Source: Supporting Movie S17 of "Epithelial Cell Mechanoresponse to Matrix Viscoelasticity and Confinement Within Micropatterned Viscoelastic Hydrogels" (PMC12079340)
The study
The authors make polyacrylamide hydrogels whose stiffness (about 0.3 or 3 kPa) and stress relaxation (elastic or viscoelastic) are set independently, coat them with fibronectin either uniformly or as narrow lines, and test how single human breast epithelial cells (MCF-10A) spread, adhere and migrate on them.

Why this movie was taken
It is one of a set following focal adhesions live in cells confined to micropatterned 5 µm wide fibronectin lines, one movie per gel type. This one is the soft elastic gel (about 0.3 kPa). A single cell expresses Talin-GFP (CellLight BacMam 2.0); talin is a focal adhesion protein. One panel, a single fluorescence channel that appears to be shown in inverted grey, so darker means more signal. The fibronectin line is not labelled in the frames. 100× objective, one image every 50 s, printed clock 00:00 to 30:00 (mm:ss), 37 frames. Scale bar 10 µm.

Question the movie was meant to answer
Where, if anywhere, does talin signal concentrate in the confined cell, does its distribution change over 30 min, and does the cell change shape or position?

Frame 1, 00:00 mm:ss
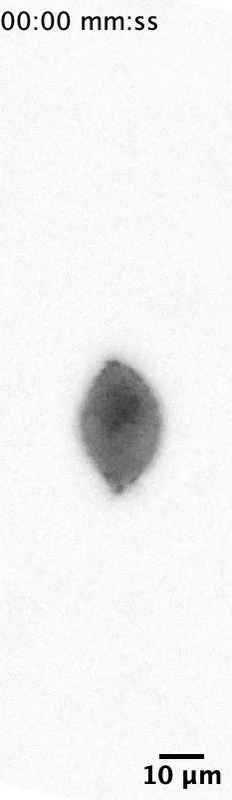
This is a single MCF-10A breast epithelial cell, held to a very soft elastic gel only through a 5 µm wide strip of fibronectin. Integrins in its membrane bind the fibronectin, and talin links their tails to actin. In cells generally, actomyosin pulling stretches talin, exposes sites for vinculin and reinforces the adhesion, provided the matrix resists. A gel of about 0.3 kPa gives little resistance, so the experiment asks whether talin can gather into lasting adhesions here, and whether the cell can use them to spread or move along the line.

At the start the cell is only modestly spread, a spindle about 30 µm long and 18 to 19 µm wide. Its flanks therefore bulge well beyond the width of the strip, probably arching over gel that offers no ligand, while its two pointed ends mark the likely line axis. Most Talin-GFP is diffuse, as expected of a large unbound cytoplasmic pool; the stronger signal off-centre in the body probably reflects thicker cytoplasm around the nucleus rather than adhesion. Small talin concentrations sit at both tips, most distinctly on a tiny knob at one end, and are candidate adhesions where tension would converge. With both ends similar, the cell shows no clear front or rear.

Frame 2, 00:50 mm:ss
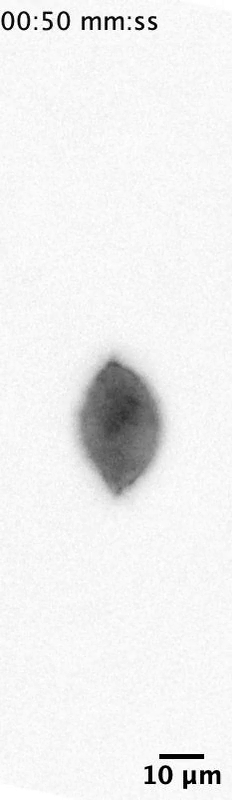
The cell keeps its place and its overall spindle shape over these 50 s, with no net advance at either end, so any remodelling is confined to its tips. The end that was a blunt, talin-rich cap has narrowed to a point and still holds a small talin concentration. At the opposite end, the knob has lost its distinct outline and merged into a smooth taper, yet talin stays concentrated at the same place with only slightly less contrast.

Small protrusions are probably being pulled in or reshaped by actin turnover and contraction, which can happen within a minute. Because the talin outlasts the knob's outline, the contact there has probably been kept while the membrane around it changed, though one interval cannot show that it is stable. Inside, the denser talin signal has shifted only subtly, as expected of moving cytoplasm, and no elongated adhesions have appeared along the flanks.

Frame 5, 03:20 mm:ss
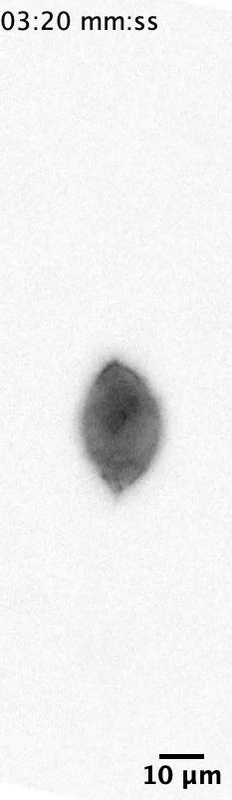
The cell stays anchored at its two tips without gaining ground, its length and width essentially unchanged over 2.5 min. At one tip, talin remains concentrated throughout: it is a compact cap at 01:40, spreads along the two converging edges at 02:30, and thins there by 03:20. A thin talin-rich arc runs just inside one of those edges, clearest from 02:30. This probably reflects talin at a loaded contact, with actin bundled along the curved margins pulling on it, although a membrane fold could look similar.

At the opposite tip, weak talin specks remain near where the knob was, and from 02:30 a second concentration gathers several micrometres away on one converging flank. The cell is therefore using more than one candidate contact at this end.

Mid-cell, the diffuse talin density has gained a small, sharper spot, seen from 02:30. It is more likely dense perinuclear material than an adhesion, but a contact beneath the cell cannot be excluded.

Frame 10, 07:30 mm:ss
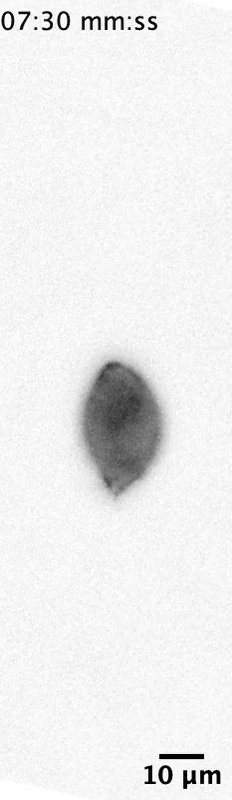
The cell keeps rearranging talin at its two anchored ends without turning this into spreading or movement: over these 4 min its length, width and position stay essentially the same. At the end with the talin cap, talin gathers into a compact spot at 05:00, then spreads out again, and by 07:30 it lines the tip and runs a short way down one flank. At the opposite end, the concentration on one flank strengthens and by 07:30 sits as a clear talin patch on the shoulder of the nub. It lies about 3 µm from the weak specks at the nub itself, so it is a second site rather than proof that the first one persists.

Probably integrin-talin clusters keep forming and dissolving where the curved cell margins pull on the strip, because such a soft gel resists too little for any one cluster to mature. Tension was not measured, so this is an inference.

The sharp mid-cell spot fades after 04:10 into a broader granular patch. That argues against a lasting contact beneath the cell and favours mobile material in thick, probably perinuclear, cytoplasm.

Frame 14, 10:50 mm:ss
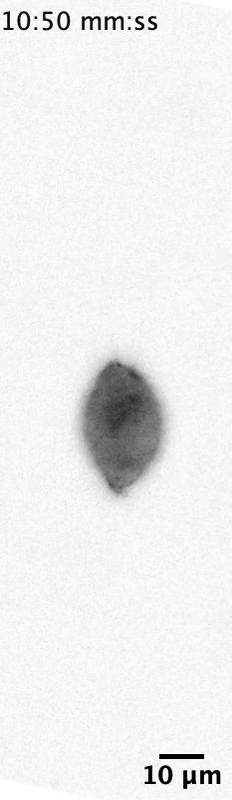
The cell shifts talin from one margin to the other at the end that carried the cap, while staying about 30 µm long and fixed in place. The talin that ran down one flank at 07:30 becomes less distinct, and from 09:10 a short streak lies along the opposite flank just behind the tip, still present at 10:50. Lasting at least 100 s, it is more than flicker. It probably marks talin gathering where the other curved margin now carries more of the pull, but a cortical fold would look similar, and it may sit off the fibronectin.

At the other end, talin builds up along the nub and both converging margins, most strongly around 08:20 to 10:00. By 10:50 the nub smooths into a blunt point and most of this talin thins out, but the spot on its shoulder stays clear. One contact is probably retained there while its neighbours are dismantled.

Deeper inside, a small patch near that end sharpens by 10:00 and softens again, while the main density tightens into an oblique band, more like moving cytoplasm than adhesion.

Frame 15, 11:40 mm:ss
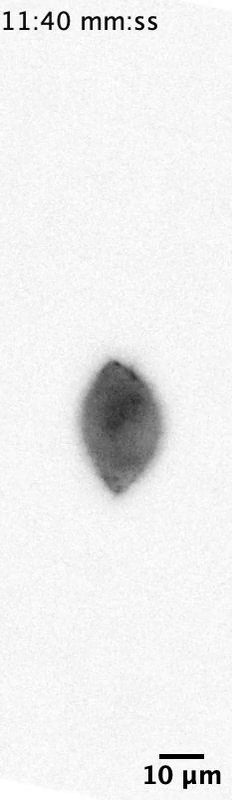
The cell holds its two-ended grip on the line and still does not spread or move; its length, width and position are unchanged over these 50 s. The short talin streak on the flank behind one tip persists and looks slightly crisper, so it has now lasted at least 150 s beside the separate small spot at the tip itself. In other cells, nascent adhesions that are not reinforced usually dissolve within a minute or two, so this streak is a somewhat better candidate for a stabilised contact. It has not visibly lengthened, though, as a maturing adhesion under load would be expected to, and a cortical fold remains possible.

At the opposite end, talin is less distinct on the outer shoulder, and a small patch now shows just inside the taper. This is probably local rearrangement at the same anchor, but a slight focus change could contribute. The oblique mid-cell band stays put, consistent with thick cytoplasm.

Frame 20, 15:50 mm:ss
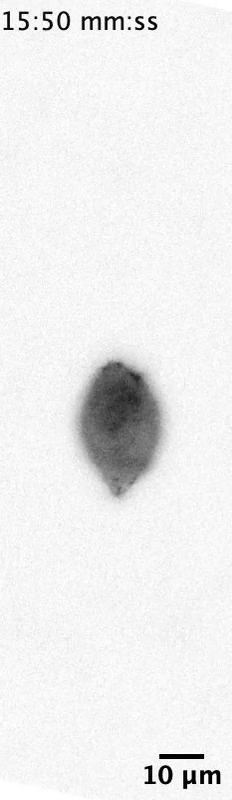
The cell now keeps one talin-rich site going for minutes, yet gains no ground from it. The streak on the flank behind one tip stays in place from 09:10 through 15:50, about 400 s, changing between a compact spot and a short smear without steadily lengthening. That outlasts typical unreinforced nascent adhesions, so a stabilised contact looks more likely. The margin juts into a small shoulder there at 12:30 and again at 15:50, as if the cell edge were held at both tip and shoulder. The two sit about 5 µm apart, so both could lie on the strip, though the line is unseen and a small ruffle or fold could also look like this.

At the opposite end, concentrated talin drops to a low at 13:20 as the flanks draw in around a narrower nub. From 14:10 two small specks stand out there: one near the tip, and one about 3 µm behind it where a patch showed at 11:40. The inner speck lies clear of the margins, so a folded edge explains it less easily than a small contact beneath the cell. The oblique mid-cell density broadens and shifts slightly toward the shoulder, as cytoplasm would. Overall length, width and position barely change.

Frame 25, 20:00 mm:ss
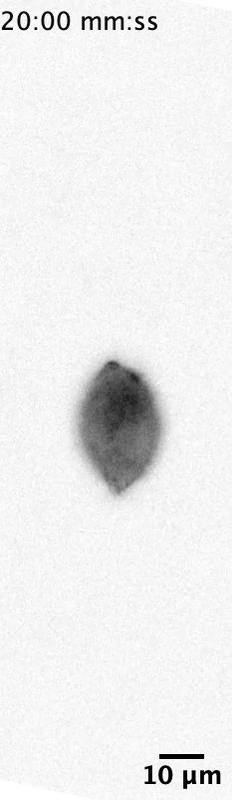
The cell keeps its grip through the same two ends, and the flank contact behind one tip now looks long-lived but still unable to mature. Talin has stayed there from 09:10 to 20:00, almost 11 min. In this interval it is a compact spot, weakens at 17:30, stretches into a streak along the margin by 19:10, then shortens again by 20:00. A growing focal adhesion would be expected to keep its added length. Probably the site persists while individual talin molecules bind and leave, with pulling too poorly resisted by the soft gel to reinforce it, though a moving cortical fold is not excluded.

Talin also gathers into a compact spot at the neighbouring tip by 20:00. At the opposite nub the two specks weaken at 16:40 to 17:30 but are distinct again by 19:10, the inner one in the same place as at 14:10. So this end also keeps small, fixed contact sites. The cell remains about 30 µm long and in place.

Mid-cell, the dense band gains contrast and a sharper border against a paler region, from about 1.2 to 1.3 times its signal since 10:50, though display scaling may contribute. The paler region may be the talin-poor nucleus, although no nuclear marker confirms it.

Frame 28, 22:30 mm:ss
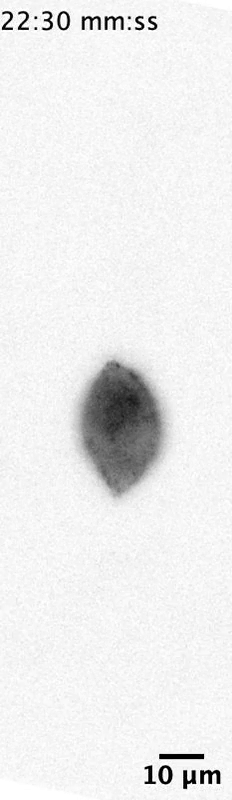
The cell loosens talin at its long-lived flank contact without letting go of the line. The contact stays distinct through 21:40 as a short streak angled along the margin, about 12.5 min after it appeared at 09:10. By 22:30 only a faint streak remains and the shoulder beside it looks smoother. Talin is probably leaving the site faster than it is replaced, perhaps because the pull there has dropped. The spot also weakened at 17:30 and recovered, so this may be another dip rather than final disassembly.

At the neighbouring tip, the compact talin cap breaks into weaker specks. At the opposite end, the inner speck is still clear at 20:50 and then fades by 22:30. Sites at both ends thus weaken together. That could be a cell-wide drop in tension, but since the specks are near the limit of detection, a small focus shift at the cell's underside could contribute even though the outline stays as sharp as before. Neither end retracts and the cell stays about 30 µm long, so holding this shape apparently does not require prominent talin clusters. The border between dense mid-cell signal and the paler region persists, still compatible with a nuclear edge.

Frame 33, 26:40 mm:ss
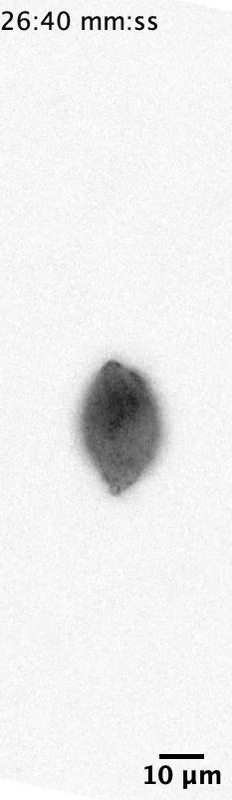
The cell restores talin at its long-lived flank contact, so the weakening at 22:30 was a dip rather than disassembly. A distinct streak is back by 23:20, lies along the margin at 24:10, is indistinct at 25:00, and returns as a weaker streak by 26:40. The same place has thus held talin on and off for about 17.5 min since 09:10. Probably some integrin-fibronectin link or local membrane curvature persists there while talin and its actin connection come and go. Recurrence at one spot makes a wandering fold less likely, but a fixed fold would still fit.

At the neighbouring tip, talin forms a small cap again. At the opposite end, the inner speck returns and stays from 23:20 through 25:50, within about 0.3 µm of where it stood at 14:10. It therefore behaves like a contact fixed to the gel beneath the cell, dimming and recovering in place, although a fixed particle would look the same. By 26:40 it is faint again while the tip becomes a small knob with specks, so this anchor is being reworked around retained sites. The cell still neither lengthens nor moves, and the dense mid-cell band stays put.

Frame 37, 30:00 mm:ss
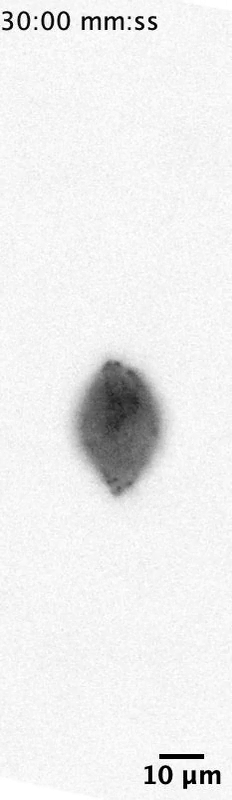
The cell ends the movie rebuilding talin at the end that had carried only small specks for most of the last quarter hour. At 27:30 two specks lie just behind that tip, the inner one where it has recurred since 14:10. By 29:10 several line both converging margins, about as much concentrated talin as around 09:00, and at 30:00 distinct clusters sit near the tip and on either side of it, the side ones slightly elongated. The side clusters are almost 5 µm apart, matching the strip's width. They probably mark small integrin-talin contacts near its two edges, though the line itself is unseen. None has become a long adhesion.

At the other end, the tip keeps its talin cap while the flank contact fades from 27:30 to 29:10. A compact spot appears on that flank at 30:00, about 1.5 µm nearer the tip than the compact spot of 16:40 to 20:50. It could be a new contact beside the old one rather than the same site refilling.

Over 30 min, talin thus concentrates at both ends and is repeatedly redistributed there, yet the cell stays about 30 µm long and in place. This fits a soft gel that allows attachment but gives too little resistance for adhesions to mature, and balanced ends may also prevent migration; neither force nor polarity was measured.

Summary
This breast epithelial cell grips a fibronectin strip on a very soft gel. Integrins bind the fibronectin, talin couples them to actin, and contraction should reinforce the link only if the gel resists. Most Talin-GFP stays diffuse throughout, densest off-centre in the cell body, while small concentrations come and go at the two pointed ends. At 00:00 both tips carry talin. By 07:30 it lines one tip and its flank, and marks a shoulder of the opposite nub. From 09:10 a streak appears on the other flank behind the first tip. It lasts to 21:40 with a dip at 17:30, weakens at 22:30, returns at 23:20, fades by 27:30, and a spot appears close by at 30:00. The opposite end carries most talin around 09:00, drops to small specks from 13:20, then gains several clusters by 29:10. One speck there recurs in a fixed place from 14:10 to the end. The cell nevertheless remains a spindle about 30 µm long and 18 µm wide. Probably its contacts are renewed in place without maturing, because the gel resists too little, but force was not measured.

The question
Talin concentrates mainly at the cell's two tips and on the flanks just behind them, as small spots and short streaks; no long adhesions appear. Its distribution changes repeatedly over 30 min, as 00:00, 07:30, 11:40, 22:30 and 30:00 show. The outline changes only locally, at nubs and shoulders, while overall length, width and position barely change. The movie answers the descriptive question clearly for this cell at this resolution. It only partly shows that the talin sites are adhesions, because the fibronectin line, actin and focal plane are not shown separately. In the companion movie on the stiff elastic gel, a cell on the same kind of line is about 110 µm long and 8 µm wide, with elongated talin streaks several micrometres long in parallel pairs about 4 µm apart. Fibroblasts on 0.6 kPa gels likewise form only small punctate adhesions (PMC8270983). This agrees with softness limiting maturation, but one cell per gel cannot prove it.

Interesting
First, talin returns to fixed places. On one flank it recurs for about 17.5 min, with a later spot about 1.5 µm away. At the other end, a speck inside the taper is found in 18 of 20 frames from 14:10, staying within a fraction of a micrometre. A lasting integrin-fibronectin link may reload with talin; a membrane fold is a rival on the flank, and a fixed particle for the inner speck. I am fairly sure of the recurrence and unsure of the cause. TIRF imaging with labelled integrin, fibronectin and membrane would separate these, and FRAP would measure talin exchange.

Second, the cell's flanks stay mostly convex and wider than the 5 µm strip. Strongly adherent cells pulling between adhesions often have inward-curved edges, set by edge tension against cortical tension (PMC8391736), so cortical tension and internal pressure may dominate here. The companion cell on the soft viscoelastic gel is longer, about 50 µm, and has inward-curved necks, so softness alone may not set this shape. The mechanics are a guess. Actin and myosin imaging, side views, traction measurements and blebbistatin would test it.

Third, talin clusters rebuild at one end late, without any advance, while the other end keeps its tip cap. The side clusters sit almost 5 µm apart, which fits contacts at the strip's two edges. The rebuilding could be random turnover, since that end held as much talin around 09:00, or an early, unsuccessful attempt at polarising. My confidence is low; longer imaging with Rac activity and vinculin reporters could distinguish them.

